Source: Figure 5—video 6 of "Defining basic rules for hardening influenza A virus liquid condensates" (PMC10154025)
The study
Influenza A virus ribonucleoproteins (vRNPs: viral RNA, nucleoprotein NP and polymerase) gather with the host protein Rab11a in cytosolic inclusions. The authors change temperature, component concentration or vRNP interactions and test how the inclusions' material properties respond.

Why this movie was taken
It tests raised Rab11a levels; a companion movie shows GFP-only control cells. Live human lung A549 cells stably expressing GFP-Rab11a were infected with PR8 virus and transfected with mCherry-NP, a proxy for vRNPs. At 12 h post-infection they received nocodazole (10 µg/mL, 2 h), which depolymerises microtubules, to reduce inclusion movement. A small region inside an inclusion was photobleached. Single panel, pseudo-coloured by intensity (dark blue low, white high), apparently mCherry-NP. The box presumably marks the targeted inclusion; neither this nor the channel is labelled. Stated rate 1 s per frame; the clock runs 00:00:00 to 00:01:48, read as h:min:s. No scale bar is visible.

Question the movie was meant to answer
What happens to the NP signal within an inclusion after part of it is bleached, when Rab11a is overexpressed?

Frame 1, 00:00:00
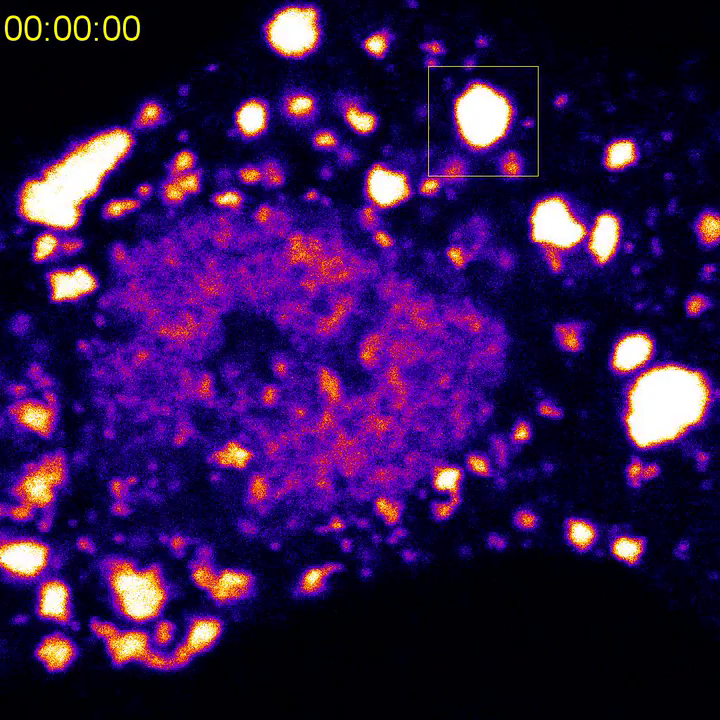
This infected lung epithelial cell is moving newly made viral genomes from nucleus to cytoplasm. From other work, vRNPs are assembled in the nucleus, exported, and bound through their polymerase to Rab11a, on recycling endosomes in the usual model or on ER-derived coated vesicles in another (PMC5680169). Rab11a membranes carrying vRNPs then cluster near modified ER into inclusions without an enclosing membrane (PMC6456594), where the eight genome segments are thought to meet before packaging. Here NP, standing in for vRNPs, fills the large nucleus at a modest, mottled level, with darker patches that are probably nucleoli. Far more NP is concentrated in the surrounding cytoplasm, from faint puncta to large inclusions, with little signal between them. Some inclusions are rounded, but others are elongated, angular or lobed, including a long one near the cell edge. Irregular shapes could mean slow relaxation, tethering to membranes or incomplete fusion; one frame cannot separate these.

With Rab11a raised and microtubules depolymerised, the bleach asks whether vRNPs rearrange inside an inclusion: unbleached NP would mix into the dark spot if they are mobile, whereas the spot would persist if they are held in place. The boxed inclusion is compact, roughly oval and uniformly bright, so it appears unbleached, although display saturation could hide internal differences.

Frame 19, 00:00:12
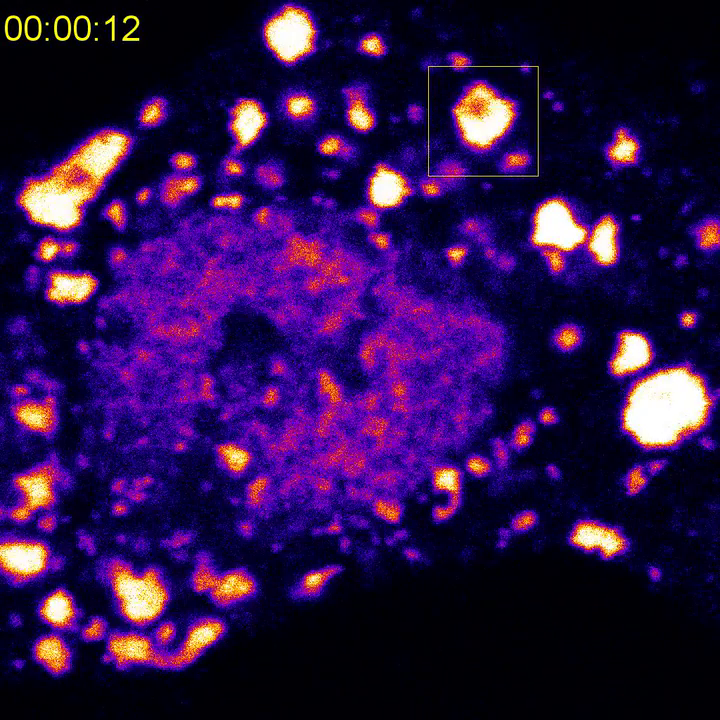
The vRNPs inside the bleached inclusion are mixing slowly. A dark NP spot appears at about clock 5 s with at most half the brightness of the far side. It keeps that depth for about five seconds, and by 12 s it is still off-centre, only slightly shallower and with blurrier edges. Free diffusion across so small a body would probably have erased the spot by now, so vRNPs are probably slowed by their bonds to each other and to Rab11a membranes. The softer edges hint at some local exchange, but the inclusion is also changing outline, so its contents may simply be shifting. The long inclusion near the cell edge gained a spot at the same moment, also still visible, and the largest inclusion shows a slight dip mostly hidden by display saturation; both were probably targeted too.

Contacts between inclusions still form without microtubules: two near the lower cell edge touch by about 6 s and are joined by a narrow NP neck by 8 s. The neck thickens until the pair is a stout two-lobed body at 12 s, which fits fusion in progress better than mere docking.

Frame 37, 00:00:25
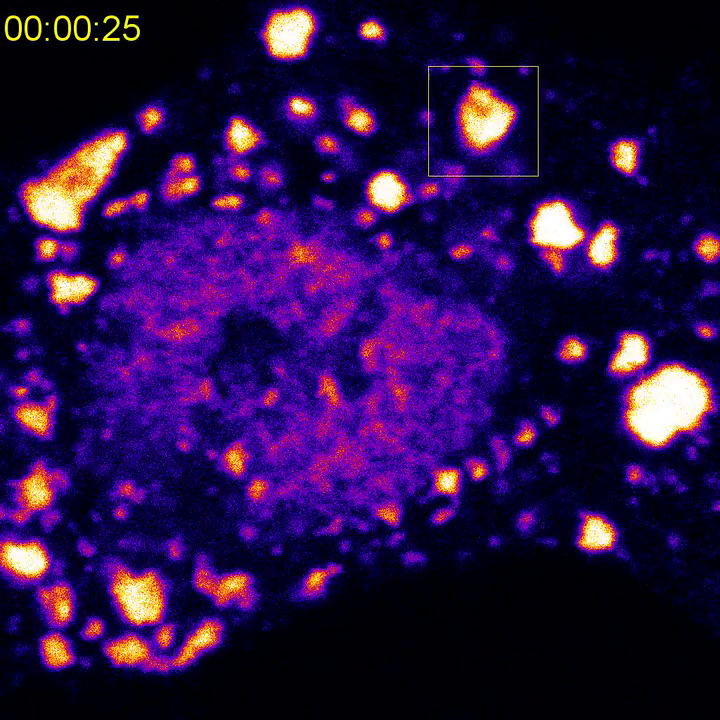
The vRNPs inside the bleached inclusion are slowly mixing. The dark NP spot spreads into a broad, shallow dip and rises from about half to about two thirds of the far side's brightness, even though imaging is dimming the whole cell. The inclusion's total NP meanwhile stays roughly constant relative to the nucleus, so the spot is probably filled mostly by NP already inside rather than by supply from the cytosol. The far side fades too, but no more than imaging bleaching would explain, so that fading alone does not prove exchange. In the long inclusion the spot widens into a dim band across the middle, with both ends still brighter. Mixing over tens of seconds suggests a viscous material, probably slowed by vRNP and Rab11a-membrane contacts that keep breaking and re-forming.

The two-lobed pair near the lower cell edge draws into one compact body by about 14 s and stays single to 25 s, though it soon sprouts short points. That favours fusion over docking, with surface tension probably driving the rounding, although rotation could also hide one lobe. Other inclusions remain angular and keep changing outline, so tension does not quickly make them all round.

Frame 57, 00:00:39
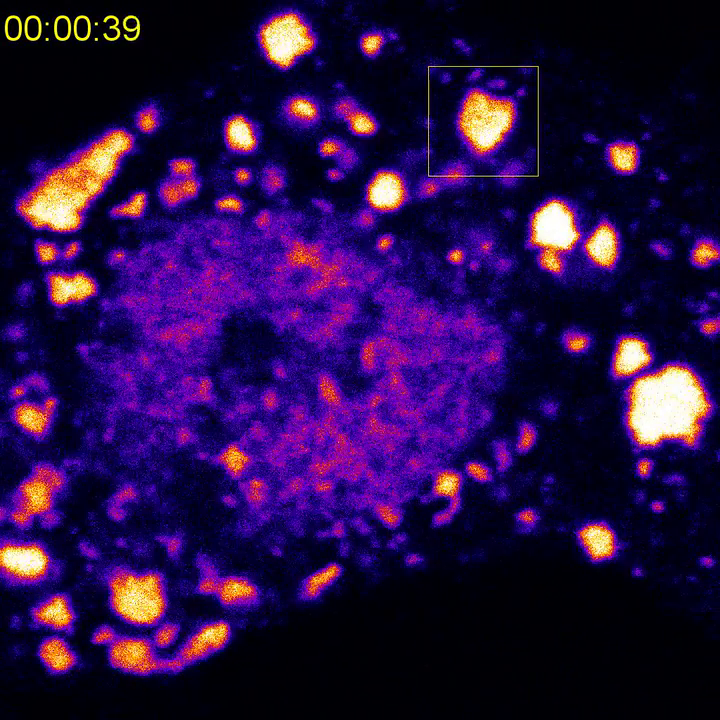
The vRNPs have now largely mixed within the bleached inclusion: by 39 s no discrete dark spot is left, only a broad slope in which the bleached half is about a tenth dimmer than the far half. Most of the evening-out was reached by about 30 s and little more follows. In the long inclusion, the dim middle band holds its brightness while both ends fade slightly, so the difference narrows, but a shallow dip remains between two brighter ends. Imaging bleaching accounts for fading of that size, so the slow narrowing there is weaker evidence for redistribution than the filled spot in the bleached inclusion. The longer inclusion being less complete fits a greater mixing distance.

The inclusions are also soft. The largest one changes from a nearly oval outline with one shallow notch to a lobed outline, with bumps forming and shifting along its lower edge within seconds. Forces from actin, ER or attached vesicles are possible causes without microtubules. Its close neighbour stays a separate body, so proximity alone does not bring quick fusion, perhaps because membranes intervene.

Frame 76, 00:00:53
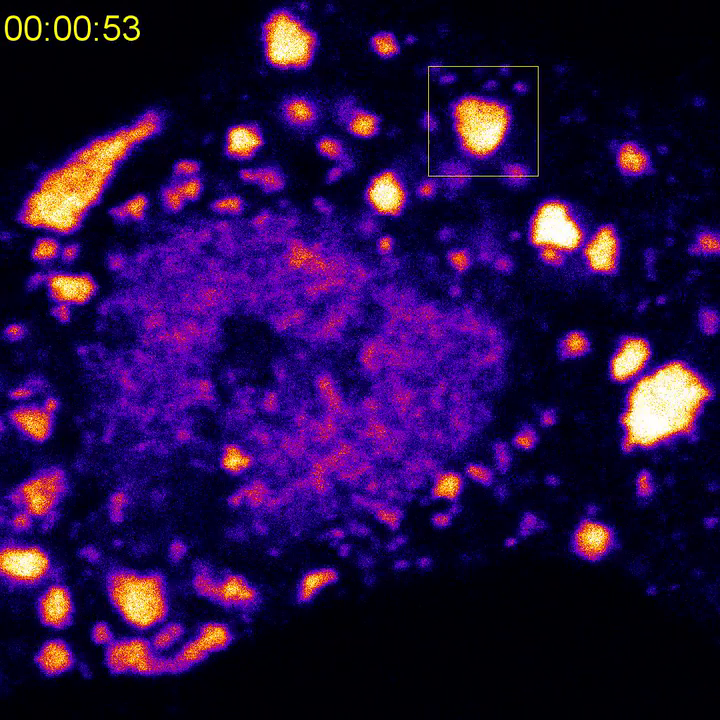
The bleached inclusion relaxes little further: no dark spot returns through 53 s as its outline shifts from notched to blunt and wedge-like, and the far half stays only about a tenth brighter. This supports real internal mixing of vRNPs over a transient tilt or shape change. In the long inclusion the narrow part fades closer to the middle, but the broad end is still clearly brighter, so equalisation over the longer distance is partial.

The long inclusion also gains a neighbour. A small NP punctum off its narrow end is separate at 43 s and still so at about 49 s, but by about 51 s a dimmer, tapered neck links them, and by 53 s it is a short stalk. This could be early fusion or a membrane-tethered contact; either way, the joined end has not rounded up.

The largest inclusion loses its notched lower edge and stretches obliquely, ending with pointed corners. Surface tension alone would round it, so local pulling, perhaps by ER or actin, probably contributes. Its close neighbour elongates alongside but remains separated by a thin gap.

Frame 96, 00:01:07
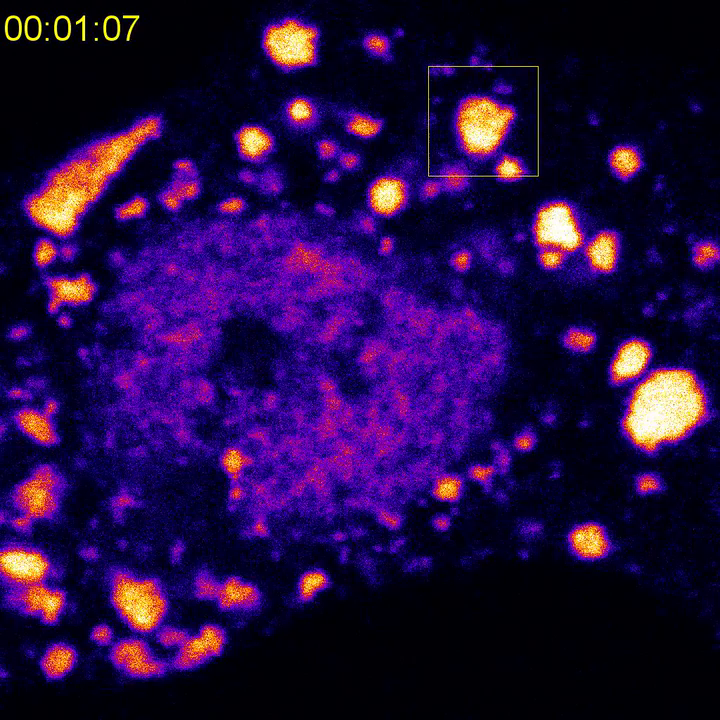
The inclusions relax and deform like a viscous fluid rather than a rigid gel. The largest one loses its pointed corners over about nine seconds, by 1:02, and becomes a smoother oval, then grows a small lower bulge. Surface tension probably drives this once local pulling eases, though rotation could contribute. The long inclusion also absorbs its small neighbour more fully: within a few seconds the dim neck fills with NP into one continuous taper, favouring fusion over tethering.

Contact has other outcomes. Near the lower cell edge, a curved NP bridge between two inclusions thins until they are nearly separate, suggesting stretching and partial fission. At the nuclear edge, an inclusion parts from the end of its hooked tail, leaving a separate punctum by 1:07. A small satellite stays docked against a bright inclusion without merging, perhaps because membranes intervene.

In the bleached inclusion, no discrete dark spot returns as it changes from a wedge to a rounder body with a small projection. One side remains about a tenth brighter, so mixing may be incomplete or thickness uneven. A nearby punctum brightens but stays separate; it may be entering focus or gathering vRNPs.

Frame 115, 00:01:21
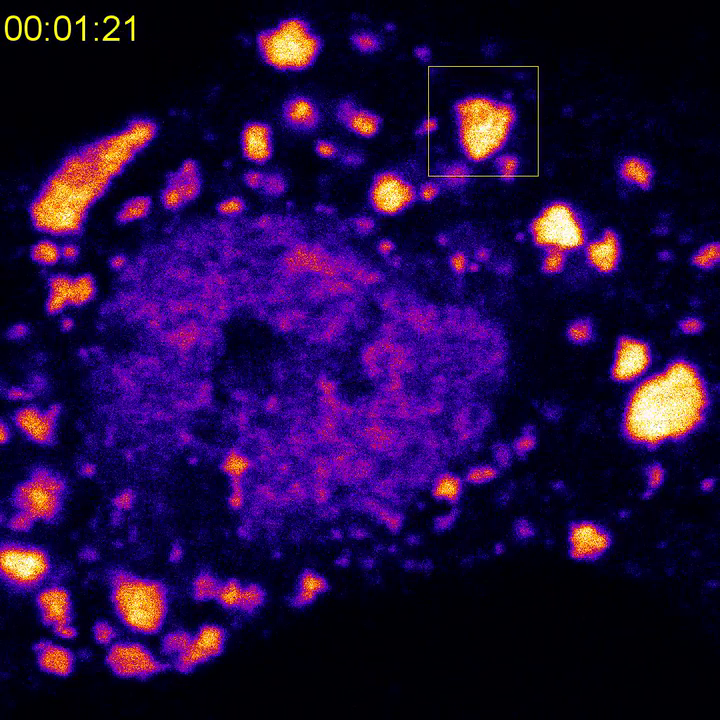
The inclusions keep behaving as soft, deformable bodies, and none settles into a stable round shape. The largest one resorbs its lower bulge by about 1:11, then draws out a pointed upper corner by 1:17 to 1:19 and is still angular at 1:21. Relaxation is therefore repeatedly overridden, perhaps by ER, actin or attached membranes pulling on it, since microtubules should be largely gone.

In the bleached inclusion, vRNPs stay mixed: no dark spot returns while the body changes from roundish to shield-shaped. The punctum beside it has dimmed again without merging, so its earlier brightening was more likely focus than vRNP gathering. The long inclusion keeps its absorbed neighbour, although the joint pinches briefly around 1:13 before smoothing again. Its middle is still clearly dimmer than its broad end, from incomplete mixing or smaller thickness.

Near the lower cell edge, the pair once linked by a thinning bridge separates by about 1:13, although a faint strand reaches across again at 1:21, and another touching pair has drawn apart, consistent with fission or undocking. A small punctum meanwhile settles onto one of the bridged pair and stays as a dimmer side lobe. The docked satellite still has not fused.

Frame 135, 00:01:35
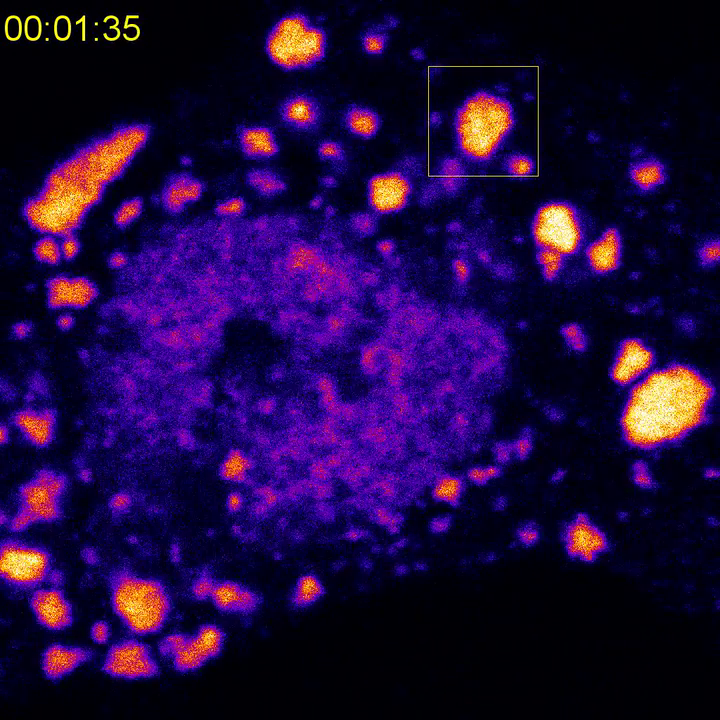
The bleached inclusion has essentially finished mixing and now mainly changes shape: the body goes from shield-shaped to a blunter oval with no dark spot returning and only a slight difference between its halves. The punctum beside it brightens again and comes close around 1:23 to 1:27, then lies clearly apart by 1:35, so encounters do not guarantee fusion.

The docked satellite remains narrow-necked and dimmer than its host. Because vRNPs even out within a single inclusion over tens of seconds, this persistent difference suggests little exchange across the contact, perhaps because membranes intervene, although the satellite's small size could also make it look dim.

The largest inclusion loses its upper point by about 1:25 and stays a broad, slightly cornered oval, again relaxing within seconds, while its neighbour stays across a thin gap. The long inclusion's middle stays about three quarters as bright as its broad end with little further change, so uneven thickness or a poorly exchanging part becomes likelier than mixing still under way. At the nuclear edge, two tailed NP bodies each part from the punctum on their tail by about 1:27, suggesting fission; both remain apart at 1:35.

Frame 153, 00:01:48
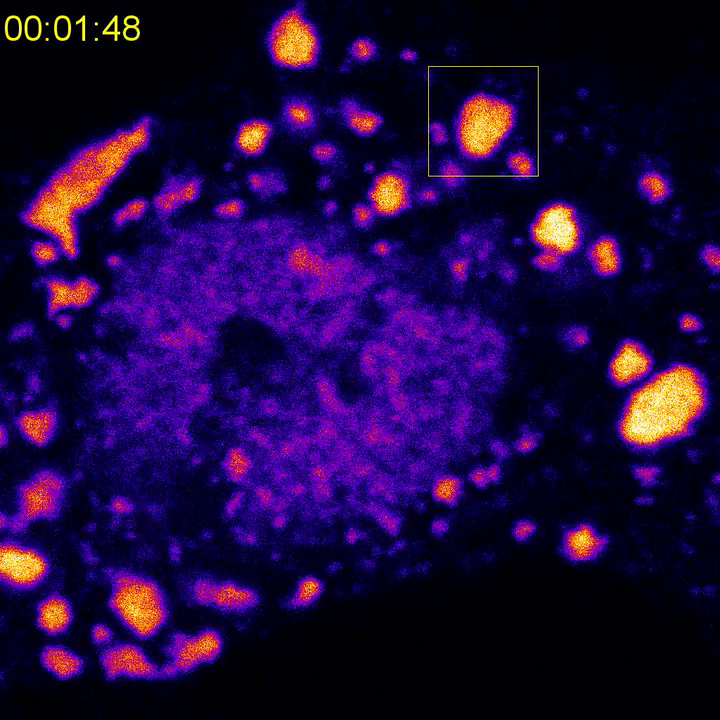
The vRNPs remain mixed to the end of the movie: the bleached inclusion passes through wedge-like and lobed outlines to a rounded oval with no dark spot and only a weak slope in NP. With Rab11a raised, NP evens out over roughly half a minute, consistent with a viscous liquid. This cell alone cannot show whether extra Rab11a altered that rate.

The long inclusion gains a second neighbour. One of two puncta below its broad end becomes linked around 1:38 and is a continuous tapered prong by 1:48, probably through fusion, while the other stays separate. The broad end and the middle now fade together, keeping a difference of about a quarter, so the gradient is not visibly relaxing any more.

The docked satellite flattens against its host but stays dimmer and distinct, still suggesting a barrier to fusion. Near the lower cell edge, a faint NP bridge again joins two inclusions, so contacts appear reversible. The largest inclusion turns angular again, implying continued pulling despite nocodazole.

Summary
In this infected lung cell, vRNPs made in the nucleus gather with Rab11a, which other work places on recycling endosomes or on ER-derived coated vesicles (PMC5680169), into cytosolic inclusions. Throughout, NP stays far more concentrated in inclusions than in the cytosol between them, as expected for a condensed phase. Bleaching at about 5 s leaves a dark spot in the boxed inclusion, still off-centre at 12 s. By 25 s it is a broad, shallow dip, and by 39 s no discrete spot is left, only a slope of about a tenth that persists. A longer bleached inclusion evens out only partly: its middle is still about a quarter dimmer than its broad end at 108 s. vRNPs therefore move within the body, probably through contacts that repeatedly break and re-form.

Inclusions also exchange material by contact. Two near the lower cell edge join by 8 s and compact by 14 s, and the long inclusion merges with small neighbours at about 51–57 s and 98–108 s. Bridges also thin, part and re-form, and two bodies at the nuclear edge part from the puncta on their tails by about 87 s. Earlier work found that nocodazole greatly reduced fusion and fission (PMC6456594), so reduced is not abolished here. Outlines round up within seconds, then become angular again, so surface tension probably competes with continuing local forces.

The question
After bleaching, NP redistributes within the inclusion: the spot starts at no more than half the brightness of the far side, is about two thirds by 25 s and levels off at about three quarters by 30–40 s, with no return through 108 s. After the bleach, the inclusion's total NP fades in step with the nucleus, which loses about a third to imaging, so there is no sign of large net supply from the cytosol and internal mixing is the likelier source. The far side's own fading is no faster than imaging bleaching and does not show exchange by itself.

The movie answers the descriptive question fairly clearly: vRNPs remain mobile, as in a viscous liquid. In the companion GFP-only movie, the dark centre also fills, over about a minute or more, so mixing does not require extra Rab11a; in the companion nucleozin-hardened movie, a dark centre is still visible over a minute after bleaching. One cell per condition, different bleach sizes and different displays do not allow rates to be compared. Display saturation, shape change and rotation prevent a precise rate here.

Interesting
1. Inclusions keep deforming despite nocodazole; the largest is pointed at 53 s, smoother by 62 s and angular again at 81 s. ER, attached membranes or actin may pull on them. The deformation is clear, its cause a guess; in earlier work latrunculin did not change fusion or fission (PMC6456594), which says nothing yet about shape. Image actin and ER alongside NP, add latrunculin, score outline changes, and check for residual microtubules.

2. Contact has different outcomes. Some inclusions merge, yet a dimmer satellite stays docked throughout. Membrane between them, or different composition, could block fusion. I am moderately sure they remain separate; overlap in depth is possible. Bleach only the satellite and watch for exchange, then use correlative electron microscopy.

3. Within the nucleus, NP-rich patches and NP-poor areas largely keep their places relative to one another from 0 to 108 s while the whole pattern drifts slightly and inclusions reshape. NP may be held on chromatin; one study proposes that new vRNPs are recruited to facultative heterochromatin (PMC5028886). Persistence is fairly clear, tethering uncertain. Bleach a nuclear patch, label chromatin and nucleoli, and compare NP mutants that cannot bind RNA.

